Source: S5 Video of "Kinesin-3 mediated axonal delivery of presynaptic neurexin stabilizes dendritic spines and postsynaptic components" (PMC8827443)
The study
The authors use live fluorescence imaging and genetics in the nematode C. elegans to study how synapses onto GABAergic DD motor neurons form and are maintained. The DD dendrites carry small finger-like protrusions, called dendritic spines, which face cholinergic motor neuron inputs. They compare wild type with mutants, including ones lacking the presynaptic adhesion protein neurexin (nrx-1).

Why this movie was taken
It is the wild-type, L4 larval stage recording in a set of spine movies; the others show wild type and nrx-1 mutants at 16 hours after hatch. DD neurons express membrane-attached GFP (Pflp-13::myrGFP), which outlines dendrite and spines. The frames appear in inverted greyscale, so dark is signal. Worms were immobilised with muscimol in a PEG hydrogel. A confocal z-stack was taken every 5 min; 25 frames, with a printed clock from 0 to 120 min. The methods say live imaging was of DD1 dendrites; the caption says only DD. Spines project ventrally from the dendrite. Single panel, no scale given.

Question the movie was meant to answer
Do the spines on the dendrite change in number, length or shape over the recording at this stage, and if so, how?

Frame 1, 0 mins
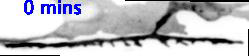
The DD neuron is a GABAergic inhibitory motor neuron whose ventral process, by this larval stage, serves as a dendrite. Other work shows that cholinergic motor neurons excite it through synapses apposed to its spines, and that it then releases GABA onto dorsal muscle, relaxing that side while the opposite side contracts. Each spine is a small outgrowth of membrane, normally supported by actin, that brings receptors up to a presynaptic release site. Myristoylated GFP reports only the neuron's membrane, so the presynaptic partners, receptors and synaptic activity are unseen here. Muscimol, a GABA receptor agonist, helps keep the worm still by relaxing its muscles.

At time zero the dendrite already carries an established row of spines, roughly ten resolvable, projecting ventrally. They are most distinct on either side of the point where a thick, spineless oblique process joins. This process leads up to a spindle-shaped, thinly outlined structure that is probably the cell body, and in DD1 the stretch beside the cell body is known to lack synapses and spines (PMC6057746). Some spines are short stubs and others longer fingers slanted toward the cell-body side. A single time point cannot tell whether these shapes are stable or stages of growth and retraction. The five-minute sampling will test whether individual spines persist, though faster movements could be missed.

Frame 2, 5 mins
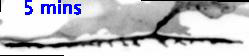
The DD dendrite keeps its spine array over these five minutes while the tissue around it shears. The prominent fingers on both sides of the junction can be matched one to one with those at time zero, with no clear loss or new outgrowth. Nearly all their tips, stubs included, slide the same way along the dendrite, away from the cell body, by about half a dendrite width, and the shaft goes partly with them. Neighbouring spines moving by their own actin would be unlikely to agree so well.

Meanwhile the probable cell body lifts dorsally and slides in the opposite direction, carrying with it the oblique process and the diffuse signal around it. The opposed movement suggests slight residual bending or rolling of the worm's body rather than growth or migration by the neuron. The fingers' slightly more hooked look probably comes from the same tilt. That the spines keep their order and spacing through this suggests established structures, not protrusions that turn over within minutes, although one interval is a weak test.

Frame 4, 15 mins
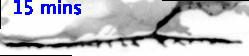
The DD dendrite holds its spine array for another ten minutes, with each prominent finger flanking the junction persisting and no clear outgrowth or loss. The tips creep slightly farther away from the cell body, again together, and their ventral reach barely changes. The hooked finger just before the junction stays hooked, so the change noted at 5 minutes has not led to retraction. A slender spine on the cell-body side of the junction looks fainter, but it is still there and so thin that a small focus change could explain this. Persistence does not mean the interior is static: spine actin probably keeps turning over while the overall shape is maintained, which a membrane marker cannot show.

The probable cell body continues to lift dorsally, which straightens the oblique process, and a pale gap in the diffuse signal above the dendrite widens steadily. Because the spines do not change shape with these movements, neighbouring tissue is probably shifting or entering a different focal depth as the worm settles, rather than the neuron remodelling.

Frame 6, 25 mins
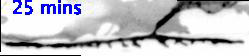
The DD dendrite still maintains its spines rather than exchanging them: at 25 minutes every prominent finger flanking the junction can be matched to its 15-minute counterpart, with no clear outgrowth or loss. The slender spine that had looked fainter is clearer again, so that fading was probably a focus effect rather than the start of retraction.

The direction of sliding now reverses on one side. Spines on the cell-body side of the junction move back toward their starting positions by up to half a dendrite width, and the dendrite's end beneath the cell body shifts with them by a similar amount. Spines on the far side hardly move. This is better explained by uneven stretching or settling of the worm's body than by spine growth. The probable cell body lifts only a little more, while the pale gap widens by about half again, without disturbing the spines.

Persistence through five intervals makes minute-scale turnover of these larger spines unlikely. Adhesion to presynaptic partners and a continually renewed actin core could both stabilise them, but neither is visible here. Small changes in the stubbier spines remain unresolved.

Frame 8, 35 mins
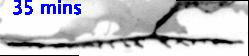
The DD dendrite keeps the same spines for another ten minutes, with no clear birth or loss, but their posture is changing slightly. Fingers on both sides of the junction have tips lying farther toward the cell-body side, by up to half a dendrite width and all in the same direction, at both five-minute steps. This brings them back near where they began. Independent actin-driven motility would more likely send neighbouring spines different ways.

Tissue dorsal to the dendrite, including the probable cell body and the upper part of the process leading to it, drifts the opposite way. Together these suggest a slow shear or slight roll of the immobilised body, tilting spines that are probably anchored in surrounding tissue. The dendrite's end beneath the cell body hardly moves, so simple stretching or settling is an incomplete explanation.

The long spine just beyond the junction looks more slanted and slightly longer, but the fingers across the junction also reach a little farther ventrally over the same steps. A shared change of this kind fits tilting, which lengthens the projection of every leaning spine, better than growth of one spine.

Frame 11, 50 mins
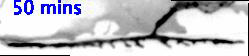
The DD dendrite keeps the same spine array for another fifteen minutes, and the slow sliding and leaning seen earlier have nearly stopped. Each finger flanking the junction keeps its place, hook or slant, with tips shifting at most slightly, and I see no clear birth or loss. The probable cell body and the nearly straight process leading to it also hold almost still, and the pale gap stops widening after a small last increase, as expected if the movement came from the body settling. The frames seem to have been realigned, though, so residual body motion is hard to judge.

The long spine just beyond the junction does not keep lengthening, so its apparent extension at 35 minutes was more likely tilt than sustained growth, although a brief extension that then stopped is possible. The slender spine next to it also persists.

Fifty minutes without visible exchange suggests that these L4 spines are maintained structures, probably held by a renewed actin core and synaptic adhesion. This movie alone cannot show whether neurexin contributes.

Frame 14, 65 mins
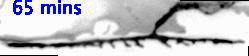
The DD dendrite's spines did not visibly change between 50 and 65 minutes. Each prominent finger flanking the junction keeps its base, length and slant at every five-minute step, with no clear birth or loss. The slender spine beyond the long one varies slightly in sharpness, but it does not progressively shorten, so this is more likely focus or noise than retraction.

The neuron's more dorsal parts do begin to move. The upper stretch of the thick process sinks slightly toward the dendrite and sharpens, so the process starts to bend near the probable cell body, which sinks a little too. The base of the process and the spines stay where they were. This looks like passive bowing as dorsal tissue shifts or rolls into focus, because nothing in the dendrite grows or shortens to match.

Just over an hour of persistence strengthens the case that these L4 spines are maintained, probably with actin subunits and membrane still exchanging inside a steady outline. Shape alone cannot show whether their synapses are active.

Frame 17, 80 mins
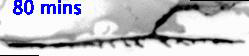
The DD dendrite again keeps its spines without visible exchange. From 65 to 80 minutes each finger flanking the junction holds its base, hook or slant, and the slender spine beside the long one persists, with only slight flicker in sharpness.

The thick process keeps bending: its upper stretch sinks by about another half dendrite width and now runs almost parallel to the dendrite before reaching the probable cell body, which also sinks slightly. The worm is therefore not simply drifting as a rigid whole. Dorsal tissue is still shifting relative to the ventral cord, slowly enough that the spines are not dragged with it, so the dendrite is probably held more firmly than the cell body.

The dendrite also develops no new beading or swelling and its myrGFP outline does not obviously fade, which argues against gross damage from repeated imaging. The stability therefore probably reflects maintained spines in a healthy neuron, although muscimol could dampen circuit activity and any activity-driven motility.

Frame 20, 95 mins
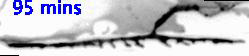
The DD dendrite's spines did not visibly change between 80 and 95 minutes. Every finger flanking the junction keeps its base and slant at each five-minute step, any change in length is near the resolution limit, and the slender spine beside the long one flickers in sharpness without shortening. The probable cell body and upper process sink slightly farther toward the dendrite, deepening the bend, while the base of the process stays in place.

This bears on the question raised at time zero. Resolvable stubs have not grown into fingers, and fingers have not shrunk into stubs, so these different shapes are unlikely to be stages of a rapid growth and retraction cycle. Each spine probably has its own local balance of actin assembly and disassembly, perhaps set by its presynaptic contact, which this membrane marker cannot show. Slower turnover, over many hours, and subtle changes in the smallest stubs remain possible.

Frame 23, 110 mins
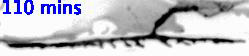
The DD dendrite's spines did not visibly change between 95 and 110 minutes. Each finger flanking the junction keeps its base, length and slant. The slender spine beside the long one is slightly paler at some time points but does not shorten. The bent process and the probable cell body are nearly still over this interval too.

This long run also weakens the concern raised at time zero that five-minute sampling might miss faster movements. If the prominent spines were repeatedly collapsing and regrowing between time points, some of the 23 samples should have caught them at intermediate lengths, yet they look alike each time. Brief events could still escape: in other imaging of DD neurons most spines were stable, but thin extensions from the dendritic shaft sometimes appeared and retracted within minutes (PMC6802951). I see none here.

Any actin turnover inside these spines is therefore probably balanced, renewing the core without changing their outline. Because this is one neuron in an immobilised worm, it cannot show how widely such stability holds at L4, or whether it needs presynaptic contact.

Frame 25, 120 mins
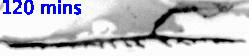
The DD dendrite ends the two hours with the spine array it began with. Over the last ten minutes, each finger flanking the junction keeps its base, length and slant, and the slender spine beside the long one persists. For the resolvable spines, the movie's question is therefore answered: I saw no clear gain or loss and no lasting change in length beyond the resolution limit, only the early shared sliding and lean, probably from body movement.

The thick process bends slightly more near the probable cell body. Its upper stretch shows darker patches, but such patches have been visible there for about an hour, since this stretch came into sharper view, so they are not a new sign of beading. They could be uneven membrane or overlapping folds in projection, and the dendrite shows nothing similar.

Such stability suits spines holding receptors opposite established release sites, where frequent retraction would probably disrupt excitation. Whether younger spines are more motile, or neurexin is needed for stability, requires the companion recordings.

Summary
The DD neuron's ventral dendrite carries membrane fingers that, in other work, hold receptors opposite cholinergic release sites. MyrGFP shows their outline here, but not their actin, partners or activity. At 0 min the dendrite already has roughly ten resolvable spines, clearest around the point where a thick, spineless process joins it. That process probably leads to the cell body, as the segment beside the DD1 cell body does in other work (PMC6057746). The main fingers near the junction can be matched at every time point through 120 min, with no clear birth or loss.

The early change is a small shared movement. From 0 to 15 min the tips slide together away from the cell body by most of a dendrite width. Between about 15 and 40 min they return to near their starting positions, first on the cell-body side. The cell body meanwhile moves the opposite way along the body axis and back, and lifts about two dendrite widths dorsally by 25 to 40 min. After about 50 min it slowly sinks again by a little over one dendrite width. The process leading to it is therefore nearly straight from about 25 to 50 min and clearly bent by 80 to 120 min, while its base and the spines stay almost still. Slow movement of the worm's body probably explains all of this. Spine actin probably turns over within steady outlines.

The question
In this neuron, resolvable spines do not visibly change in number or show a clear sustained change in length over two hours. Their position and slant vary early on, mostly together, which fits tilt or tissue shear better than independent remodelling. The 0, 15, 25 and 40 min frames show the movement out and back, and 50 to 120 min show the subsequent stability.

The movie answers clearly for the prominent fingers, but only partly overall. One slender finger on the side away from the cell body gains about a quarter of a dendrite width in ventral reach between 50 and 120 min, too little to separate slow growth from tilt. The smallest stubs, movements between five-minute samples and changes in depth remain unresolved. Other imaging of DD neurons also found most spines stable, with occasional thin extensions that retract within minutes (PMC6802951). One muscimol-treated worm cannot establish how general this is, and the movie does not test neurexin's role.

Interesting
1. Many of the clearer spines slant toward the cell-body side, on both sides of the junction. This could reflect a polarised growth environment, positions of presynaptic partners, or body tilt. I am confident of the slant but unsure of its cause. Imaging several worms in different orientations with a presynaptic marker would help.

2. The probable cell body rises and sinks, and its process straightens and bends, while late in the movie the spines stay in place. The ventral dendrite may be anchored more firmly than the cell body, or the body may have rolled. I am sure of the movement, but its mechanism is a guess. Unprojected z-stacks with epidermal and muscle markers could separate these.

3. A rounded pale region dorsal to the dendrite appears by 5 min and enlarges several-fold until about 40 min, and a curved structure within it persists to 120 min. It could be a neighbouring cell or a space entering view, or a projection effect. Its persistence is clear, its identity unknown. If this is DD1, which lies just behind and below the terminal bulb of the pharynx (PMC11577049), then pharyngeal, coelomocyte and epidermal markers, with unprojected slices, could identify it.

